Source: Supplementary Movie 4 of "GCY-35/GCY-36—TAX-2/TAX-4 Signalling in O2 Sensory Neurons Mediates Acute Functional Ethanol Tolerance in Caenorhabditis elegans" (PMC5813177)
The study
The authors test how signalling in oxygen-sensing neurons of the nematode C. elegans relates to the effects of ethanol on the worms, using locomotion assays, calcium imaging and neuron silencing in wild-type and mutant strains.

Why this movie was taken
It is the no-ethanol control for npr-1(ad609), a mutant of the receptor NPR-1; a companion movie shows the same strain on 500 mM ethanol. About 10 young adults, kept off food for 30 min, were put on an agar plate without bacteria, inside a filter paper ring (inner diameter 1.5 cm) soaked in 20 mM CuSO4 to confine them. Single-panel greyscale stereomicroscope view, no fluorescent marker; the label reads "npr-1 (ad609) Untreated". Recorded at 1 frame per second for about 2 min (121 frames); playback is sped up 10 times. Recordings began 10 or 30 min after transfer; which one this is is not stated. The ring looks oval in the frames, so the picture may be stretched. No scale bar or clock.

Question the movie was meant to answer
How do npr-1 mutant worms move on a food-free plate without ethanol?

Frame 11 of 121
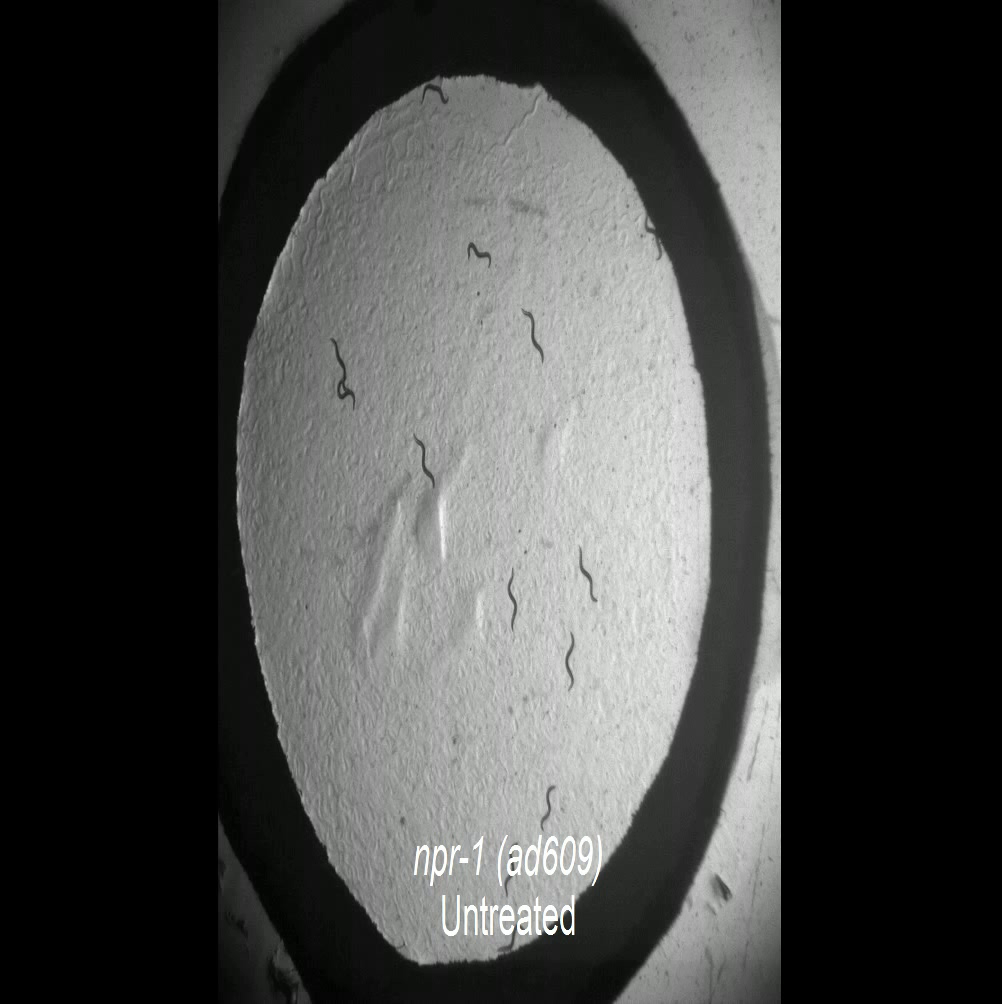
Each worm crawls on its side by passing dorsoventral bends along its body: cholinergic motor neurons contract the muscle on one side while GABAergic neurons relax the opposite side. Command interneurons choose forward or backward travel, and sensory neurons bias that choice. NPR-1 is a neuropeptide Y-like receptor known from other work to restrain a circuit containing the oxygen-sensing neurons URX, AQR and PQR and the hub neuron RMG. The ad609 mutation reduces its function, and such mutants move fast and clump on bacteria. Without food, even wild-type worms roam, so this control asks how the mutant moves before ethanol is added. The copper-soaked ring confines the worms because copper repels them, through sensory neurons such as ASH.

About a dozen adults are spread across the arena without a large clump, with some at the copper boundary. Most hold smooth, shallow S-shaped bends along the whole body, the posture of crawling worms with working, coordinated muscle. One near the far end is bent more tightly, perhaps turning, and a looped shape on one flank is either a sharp turn or two worms touching. Nothing looks limp or straightened, but a single frame cannot show speed or direction; later frames must establish those.

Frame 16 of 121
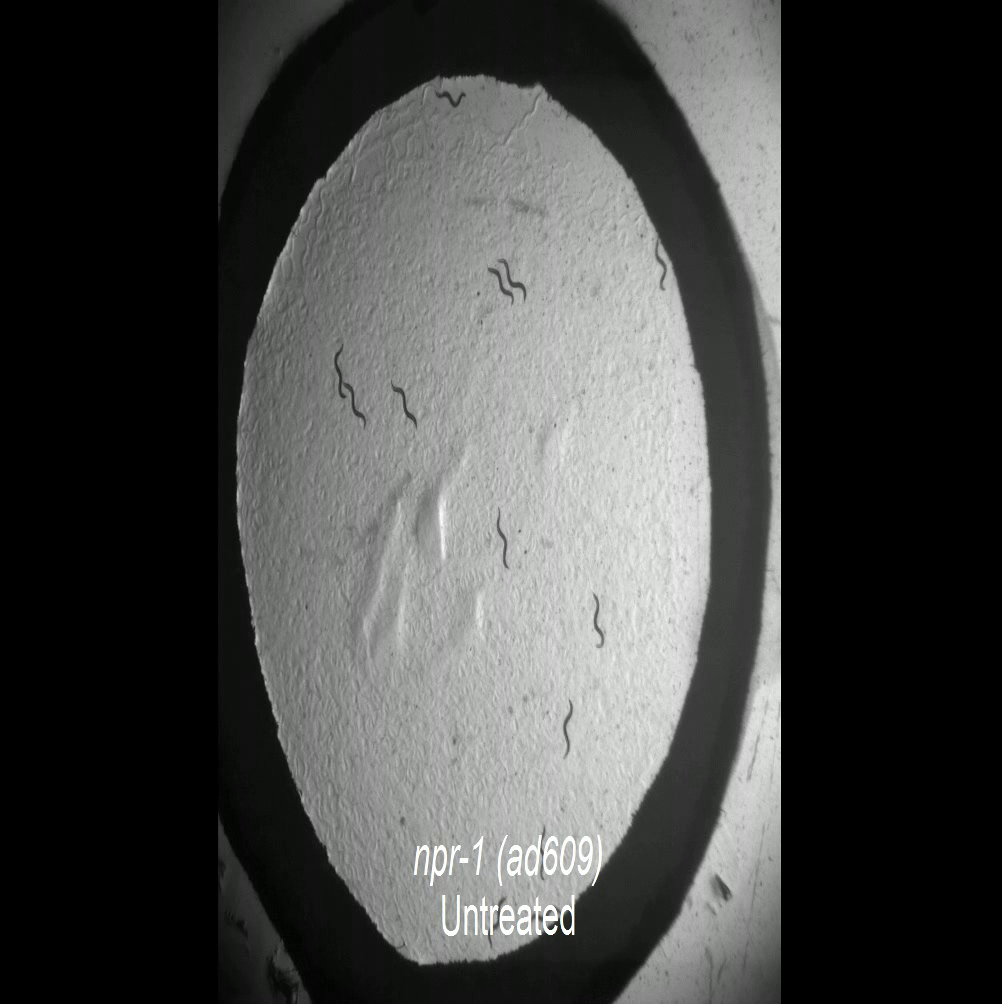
The mutants are crawling steadily and fast: over these five seconds, several worms in the open advance about one body length while their S-shaped bends change phase. Taking the ring's inner diameter as 15 mm, that is roughly 0.2 mm/s, with some error from the stretched picture. Such progress requires the motor neurons to keep alternating contraction between dorsal and ventral muscle. The worms head in different directions, so no shared cue is evident. This speed is also typical of wild-type worms roaming without food, so it cannot be credited to losing NPR-1 function.

The tightly bent worm straightens and crawls away, then comes alongside an oncoming neighbour. The looped shape resolves into two worms touching, one of which unfolds from a sharp turn and begins to separate; touch may have prompted that turn. Worms at the copper rim keep moving along or beside it, consistent with avoidance. Head and tail are hard to tell apart, so forward travel is probable rather than proven.

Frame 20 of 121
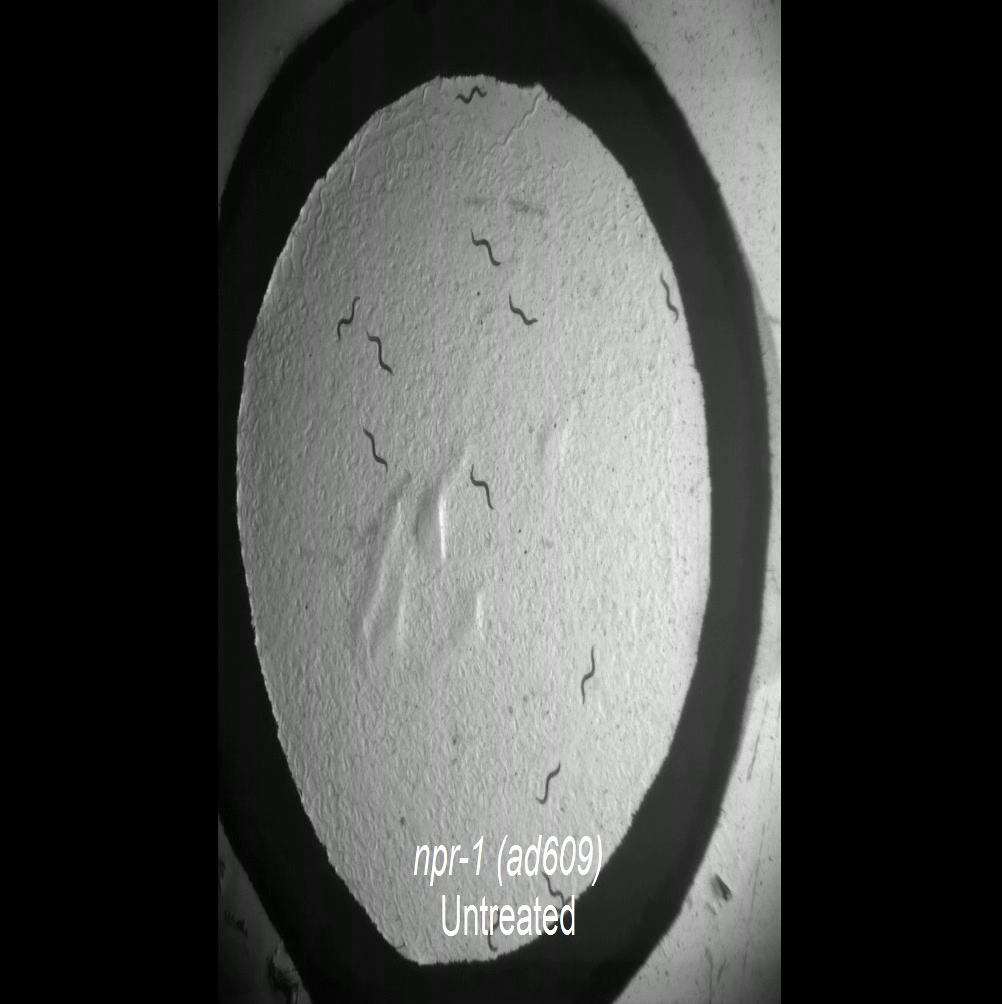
The mutants keep up sustained crawling runs, with no pause or reversal visible in the open arena. Several advance about one body length in four seconds, matching the earlier speed estimate. In each, bends pass back along the body, against the direction of travel, so that motor neurons turn local muscle contraction into thrust.

The two worms that had met side by side slide past each other in opposite directions and part within about two seconds. The other touching pair also separates: one worm crawls straight off, while its partner bends its leading end sharply and its body follows, curving onto a new heading without a visible reversal. Such brief contacts show that these mutants are not clumping here. In other work, npr-1 aggregation is strong on bacteria, so the lack of food probably explains this.

Two worms continue along the copper rim, and another nears it beneath the label; its response is not yet clear.

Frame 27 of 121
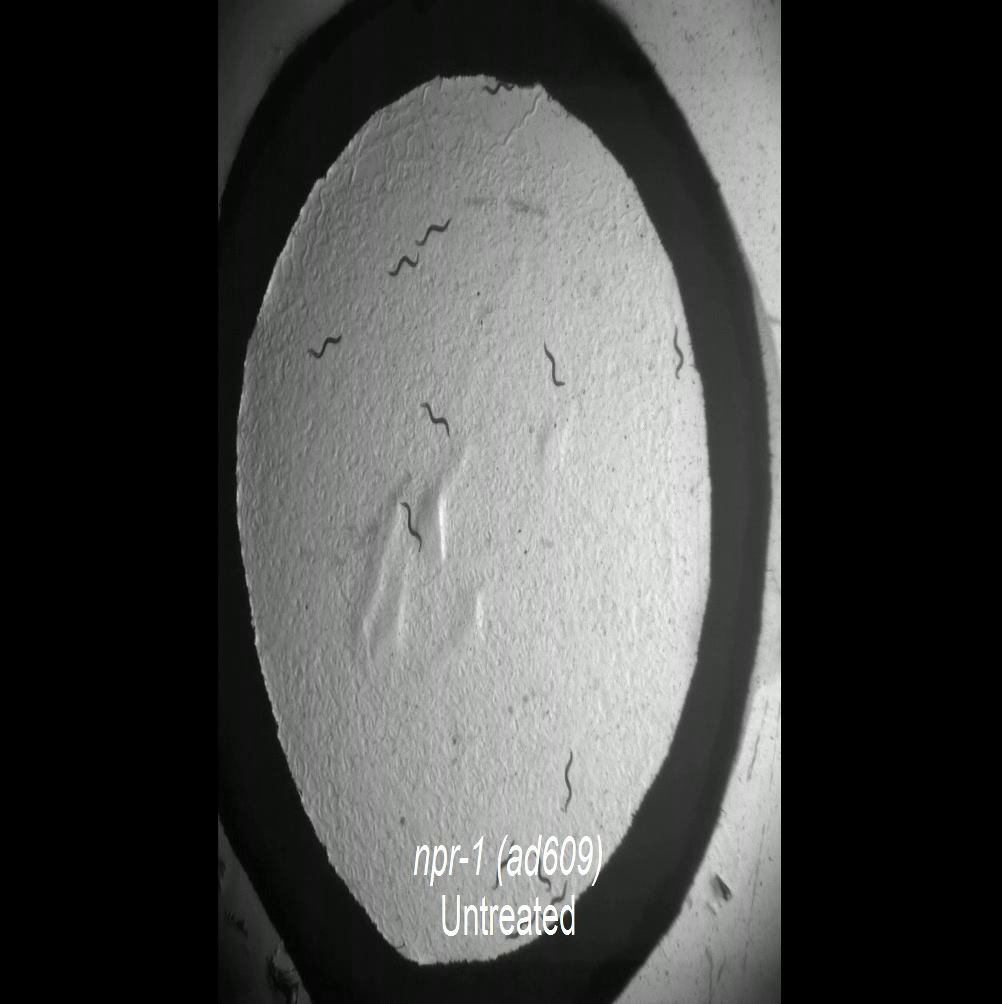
The mutants keep crawling and change heading by steering the leading end, without a visible reversal. One worm's leading tip reaches the body of a passing neighbour, then bends sharply, and the rest of its body follows onto a new course within about two seconds, while the neighbour crawls on. Touch receptors near the nose could have triggered this, but a second worm curves onto a new heading with no neighbour beside it, so such turns can also arise without contact. By the end, that second worm is almost nose to nose with the neighbour.

Scaling each axis of the stretched ring separately, worms in the open cover about 0.2–0.3 mm/s, slightly above the earlier estimate. Worms along the copper rim advance more slowly, around 0.14 mm/s, probably because repellent sensing and the barrier alter their progress. None stops in the open or shows weakened bending. Beneath the label, several worms gather near the rim, but the lettering hides their individual responses.

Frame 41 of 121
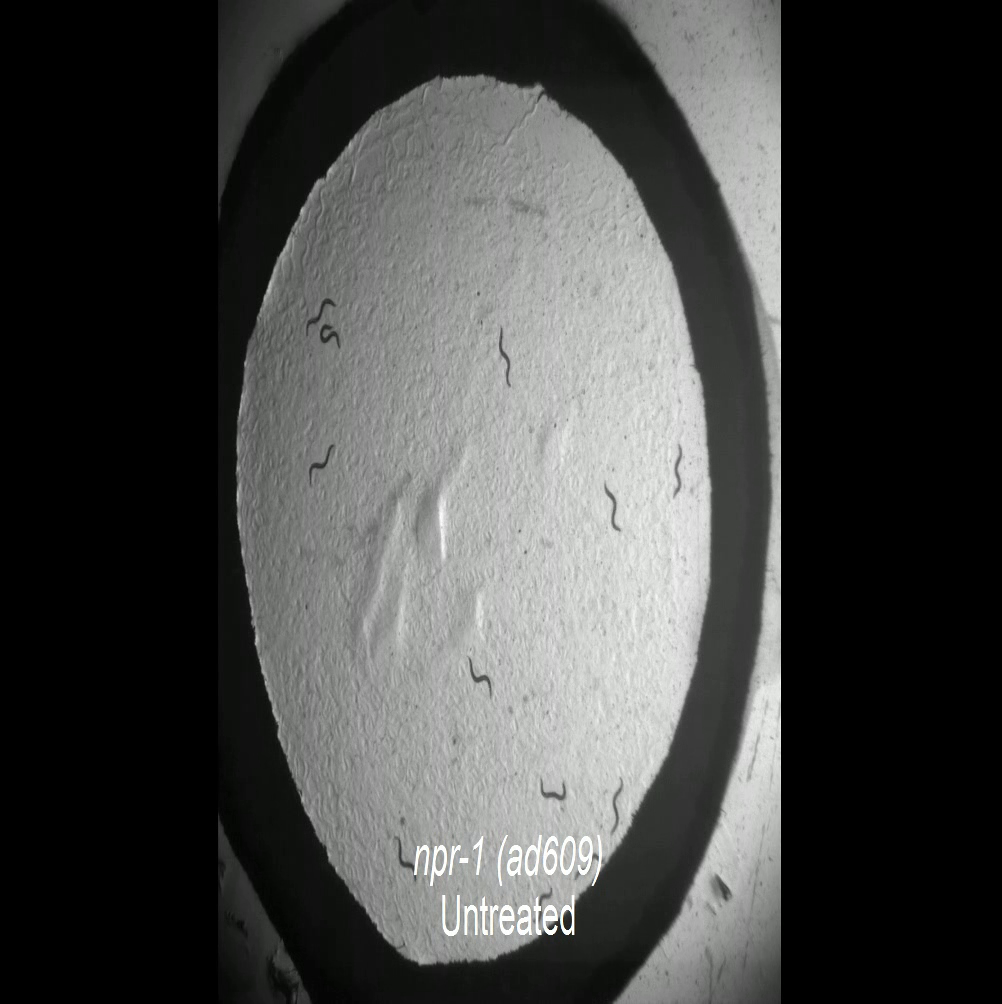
The mutants keep roaming fast, but the two clearest course changes now are reversals ending in a deep bend, not just steering. One worm crawls toward the copper rim, slows for about two seconds while still roughly 1.2 mm from the paper, then slides back along its own track for about 1.5 mm and coils tightly. A neighbour comes alongside only after the backing has begun, so touch did not start it; copper that has spread into the agar is a likelier trigger. A second heads toward the worms beneath the label, backs by about 0.9 mm and folds into a U; there the lettering hides whether copper or touch came first. In other work, AVA command interneurons drive such backing and head motor neurons such as SMD and RIV shape the turn.

The nose-to-nose pair slips past each other within two seconds, and the group beneath the label disperses, so contact still does not lead to clumping. Most uninterrupted open runs hold 0.22–0.29 mm/s and rim-followers about 0.14, with no sign of slowing over 14 seconds. The worm at the far rim is no longer distinguishable against the dark paper.

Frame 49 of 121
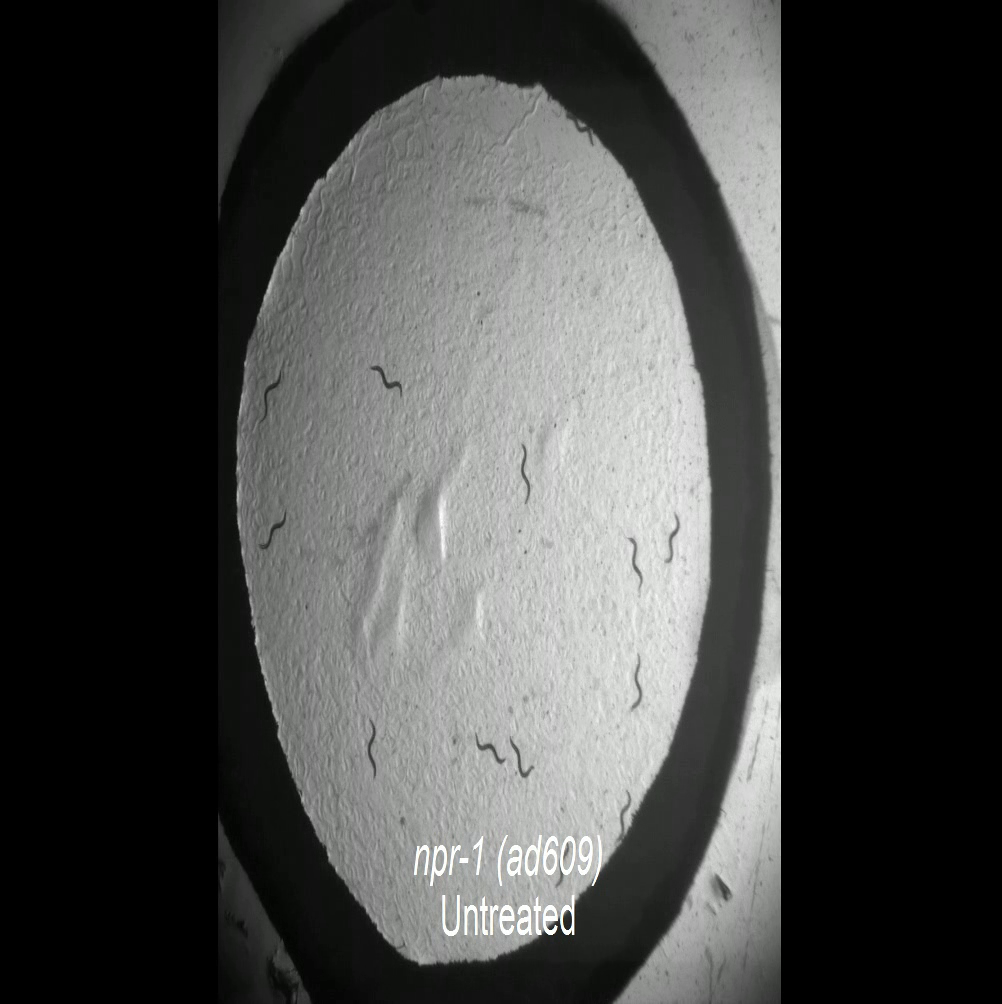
The two worms that had folded now complete their turns and run off on new headings, which supports reading those events as reversal-turn escapes. The coiled worm opens within about a second and crawls inward, away from the copper. The U-shaped one straightens and leaves the area beneath the label. In other work, forward command interneurons such as AVB take over after such a turn; here, both bodies resume shallow S-bends almost at once.

Leaving that fold brings the second worm into an oncoming neighbour. They touch, cross and part within about three seconds, with neither reversing nor staying, so again no clump forms.

Most open-arena runs cover about 0.24–0.27 mm/s, though one worm steering near the flank makes only about 0.15, similar to its neighbour at the rim. Speed therefore has not declined. A worm is visible again at the far rim, partly over the dark paper, so copper deters crossing without making contact impossible.

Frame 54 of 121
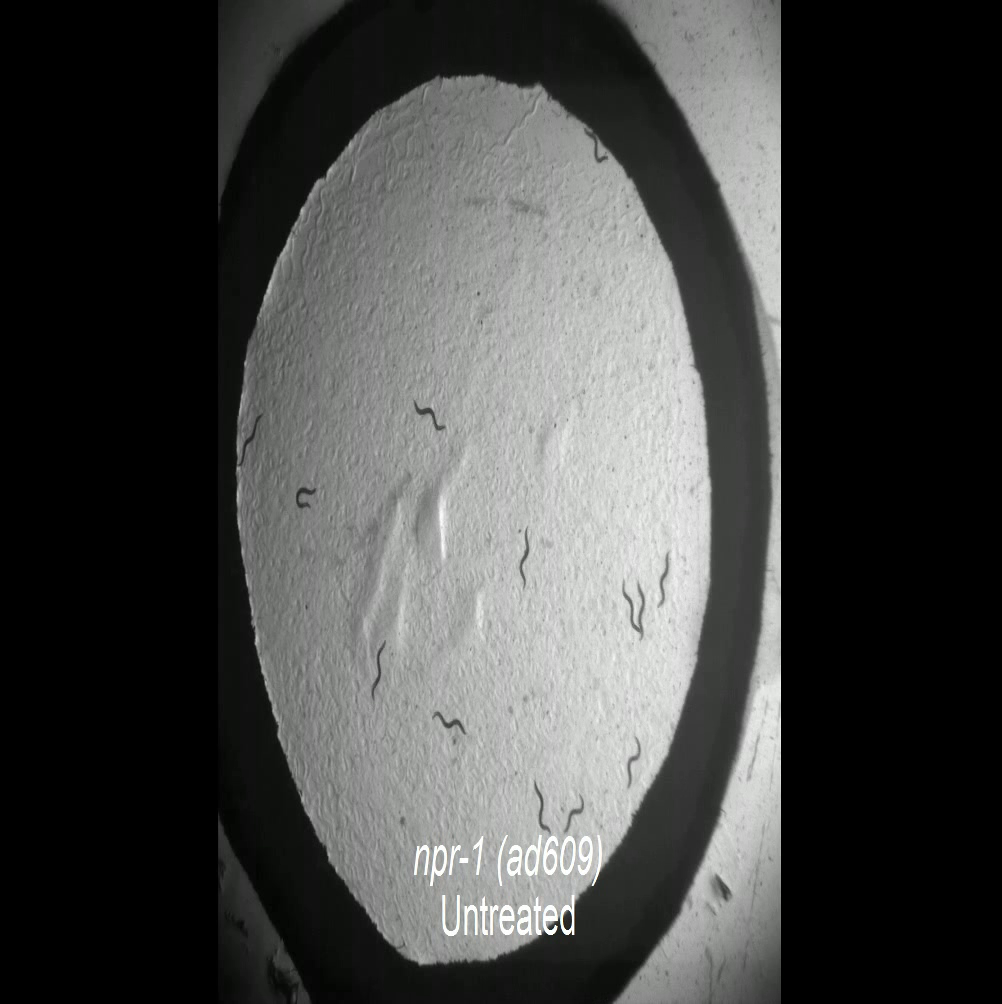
The mutants keep their fast roaming, and copper probably sets off a new reversal. Near one flank, a worm crawls to within about 1 mm of the paper, stops, then slides back along its own track for four seconds and about 1.2 mm, with its former trailing end leading. The end that had faced the paper, probably the head, then curls round and the body folds into a C, so backing is passing into a deep turn. No neighbour touches it. In other work, worms meeting a repellent back up and turn deeply as they near its border (PMC4653917); copper that has spread into the agar could act in the same way here.

Two worms that approach head-on slide alongside each other and now lie side by side; whether they part remains to be seen. The worm at the far rim leaves the dark paper and curls back onto the agar, as expected if copper sensing drives retreat. Further along the same flank as the folded worm, another reaches the paper edge.

Most uninterrupted runs still cover 0.25–0.3 mm/s, with slower individuals near 0.15–0.2. Waves and speed persist over the 43 seconds since the first note, so there is no sign of motor fatigue.

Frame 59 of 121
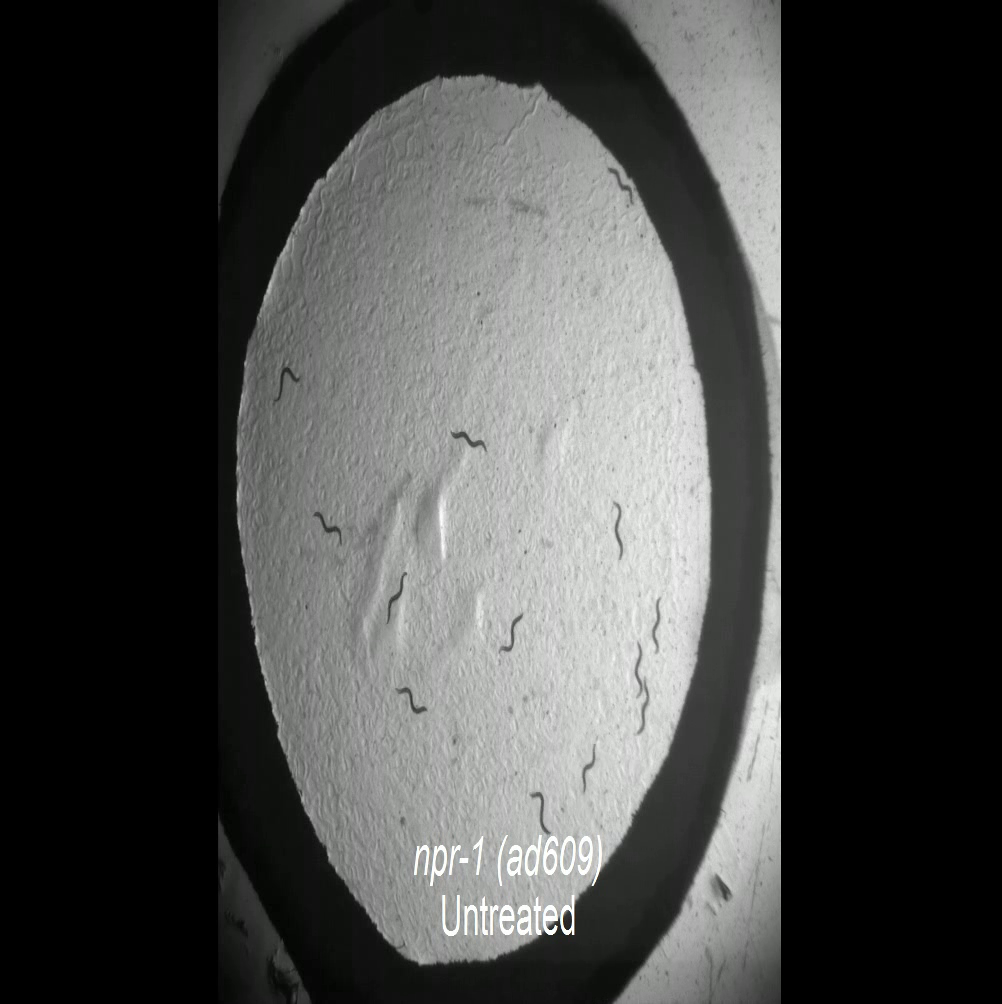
The side-by-side pair was only passing: the two mutants slide apart in opposite directions within about two seconds. One then meets another oncoming worm, and their ends overlap as the interval closes. A fresh contact so soon fits fast, undirected roaming; none so far has held worms together.

The C-shaped worm holds its fold for about a second, then opens and crawls further inward with the end that had faced the paper now leading. Backing, deep turn and new run therefore form one escape, and the fold was a switch between motor programs rather than a failure. Further along the same flank, the worm that had touched the paper edge is now backing: its rim-side end trails, its former rear leads, and it withdraws about 1.6 mm along its own track. Copper sensing through neurons such as ASH is the likely cause. The far-rim worm instead follows the edge at about 0.2 mm/s.

Beside the label, a worm pushes its leading end beneath the lettering for about three seconds, then slides back along its track while its exposed end, the former rear, hooks. This is probably another reversal.

Most open runs cover 0.25–0.28 mm/s, so drive to the body muscles remains steady.

